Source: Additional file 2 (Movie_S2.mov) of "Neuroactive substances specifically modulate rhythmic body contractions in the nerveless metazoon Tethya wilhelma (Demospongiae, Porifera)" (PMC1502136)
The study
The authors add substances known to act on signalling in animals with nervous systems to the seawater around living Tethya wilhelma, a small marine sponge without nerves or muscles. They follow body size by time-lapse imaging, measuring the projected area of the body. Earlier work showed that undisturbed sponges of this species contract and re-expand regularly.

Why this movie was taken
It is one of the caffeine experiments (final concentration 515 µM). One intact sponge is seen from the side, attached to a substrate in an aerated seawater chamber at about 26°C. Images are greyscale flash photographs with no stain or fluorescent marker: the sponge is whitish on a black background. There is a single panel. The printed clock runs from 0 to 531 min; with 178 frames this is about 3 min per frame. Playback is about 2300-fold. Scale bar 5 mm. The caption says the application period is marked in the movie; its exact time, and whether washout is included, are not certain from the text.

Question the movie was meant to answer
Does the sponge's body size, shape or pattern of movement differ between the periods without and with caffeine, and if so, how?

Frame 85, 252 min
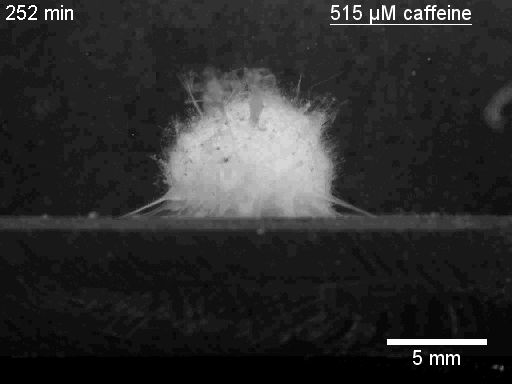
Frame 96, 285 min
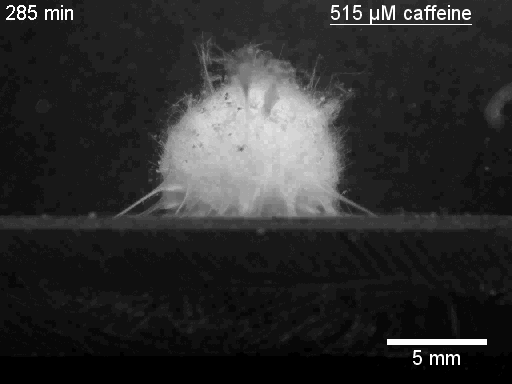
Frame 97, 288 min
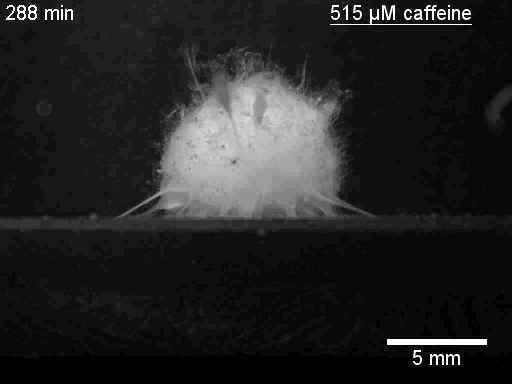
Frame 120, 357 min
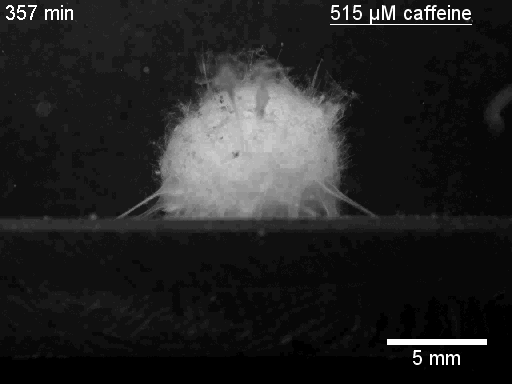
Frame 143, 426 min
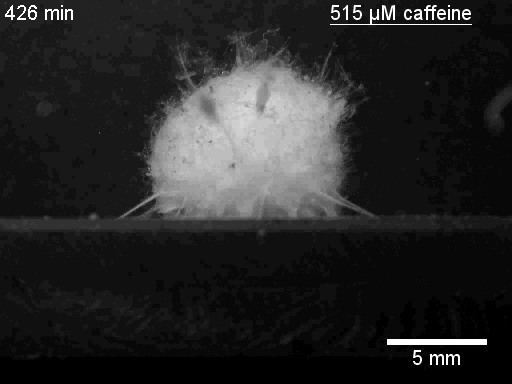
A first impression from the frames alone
Rocking at nearly constant body width during caffeine. For over an hour the body stays close to 9 mm wide while a dark surface spot travels about 1 to 1.5 mm toward the base and back (lowest near 303, 315, 330 and 345 min), and the stalked extension swings with it. The untreated resting surface is almost still. Repeated reversal argues against slow uneven relaxation. Neighbouring regions may be contracting alternately and shifting water between canal compartments, as if caffeine broke one body-wide wave into local oscillators. The movement is seen; alternation and water transfer are inferred.

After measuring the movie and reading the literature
Caffeine-treated sponge leans in loops, then reverses
After caffeine, one nerveless sponge stayed contracted and its body leaned around in loops, about five one way and then about three the other way, which looks more orderly than the uncoordinated "spasm" its authors described but was seen in only one animal from one side.

Untreated, this sponge contracts and re-expands. After caffeine it stays small for hours and sways. The first reader saw a spot travel towards the base and back while the body stayed near 9 mm wide. That is confirmed: width is 8.7-9.5 mm, excursions are 1.0-1.8 mm, and the low points fall at 303, 315, 330 and 345 min as stated. The stage is fixed. One untreated re-expansion of the same animal through overlapping sizes is about 5 to 18 times smoother, which speaks against rocking by aerated water. A cruder asymmetry measure shows a smaller contrast, 2.3% against 3.35%.

Two things change the picture. First, the visible body above the base moves with the spot: this is mostly a lean about the attachment, with no test of local emptying or filling. Second, the lean goes round. In this 1 animal the spot draws about five loops clockwise on screen up to about frame 115, then about three counter-clockwise to about frame 142, with periods of 14, then 20-22 min. The reversal is unlikely in phase-randomised tracks (p = 0.0008 from the spot, 0.012 from the shoulders), but the split was chosen after seeing the track and single outline windows are not significant. After frame 139 no loop sense remains, and the period estimate drops to 16 min.

Unequal active contraction is the likely cause, by inference. The order of the loops is seen; a wave travelling round the body is not. Two oscillators with drifting phase would draw the same loops, and with 3 min between frames the sense of the fast loops could be aliased. The reader's loss of one body-wide wave into local oscillators therefore remains possible; alternation is partly supported; water transfer is untested.

Sustained rocking was seen in 1 of 2 caffeine movies and in none of the other four treatments' movies opened, though loop direction was not measured there. In S3 the shoulders move together at first. Untreated S1 shows equal or larger asymmetry, but in bursts around contractions.

The paper already reports shaking with concurrent local contractions, and calls it not temporally coordinated. Fig. 3b, its only plot of this experiment, shows area and says the pattern was observed once. Waves over the body are known in this species (PMC4237394). What is left as new is the ordered, reversing loop, in one animal and one view. Finer original images may exist, since the Methods give 30-s monitoring for induced contraction.

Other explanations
1. Independent local contractions, as the paper words it (about 0.4). FOR: can give short loop runs; no order after frame 139; one animal. AGAINST: about five turns in one sense then three in the other.
2. Two coupled oscillators, front-back and left-right, with drifting phase (about 0.3, overlapping with the best explanation). FOR: predicts loops, a near-straight pass and reversed loops, as in frames 109-118. AGAINST: nothing here excludes it.
3. Passive rocking by aeration or current (about 0.1). FOR: airlift reactor; loose buds swing; flow was not measured. AGAINST: smooth untreated re-expansion through overlapping sizes.
4. Camera or substrate shift (below 0.02). AGAINST: 0 px from frame 97.
5. Aliasing of loop sense (about 0.1). FOR: at 3 min per frame, a 14-min clockwise loop could be a 3.8-min counter-clockwise one, which would remove the reversal. AGAINST: it would need much faster motion. Not testable in this movie.
6. Slow uneven relaxation (below 0.05). AGAINST: repeated returns for two hours.
7. Recording interruption at frames 96-97 (below 0.05). AGAINST: excursions start before it.

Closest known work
PMC1502136 (opened, source; nearest): same movie and shaking, called uncoordinated. Left as new: open loops with a 14-22 min period and a change of sense.
PMC4237394 (opened, passages): says local contractions and contraction waves over the body are reported for T. wilhelma and other sponges. Same: travelling contraction in this species. Differs: no repeated circulation, reversal or caffeine in the passages read.
PMC9287330 (opened, passages): Ephydatia contractions pass from incurrent to excurrent tissue; the abstract links them to internal calcium release. Differs: one-way.
PMC12076165 (abstract only): uterine tissue model without a fixed pacemaker; analogy only.
The authors' earlier GABA spasm and contraction-kinetics papers were not found in this collection; prior description there is possible.

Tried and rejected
Automatic spot tracking failed in ten frames and was corrected by eye. Basal edge widths barely oscillate, 0.7-1.2 px, and were replaced by shoulder heights. Patch matching scored poorly on soft texture; optical flow was used for direction only. Automatic resting specks moved 0.2-2.1 px per step in frames 2-17 but 3.4-5.4 px in 40-56, where several landed on buds or jumped together, so they are not a usable control. Shoulder SD after smoothing removal is contaminated by nearby contractions: 3.9 px at frames 2-17 but 0.7 px at 40-56. Asymmetry SD alone does not separate rocking from ordinary uneven contraction. Loop sense and reversal held for smoothing windows of 5-15 frames.

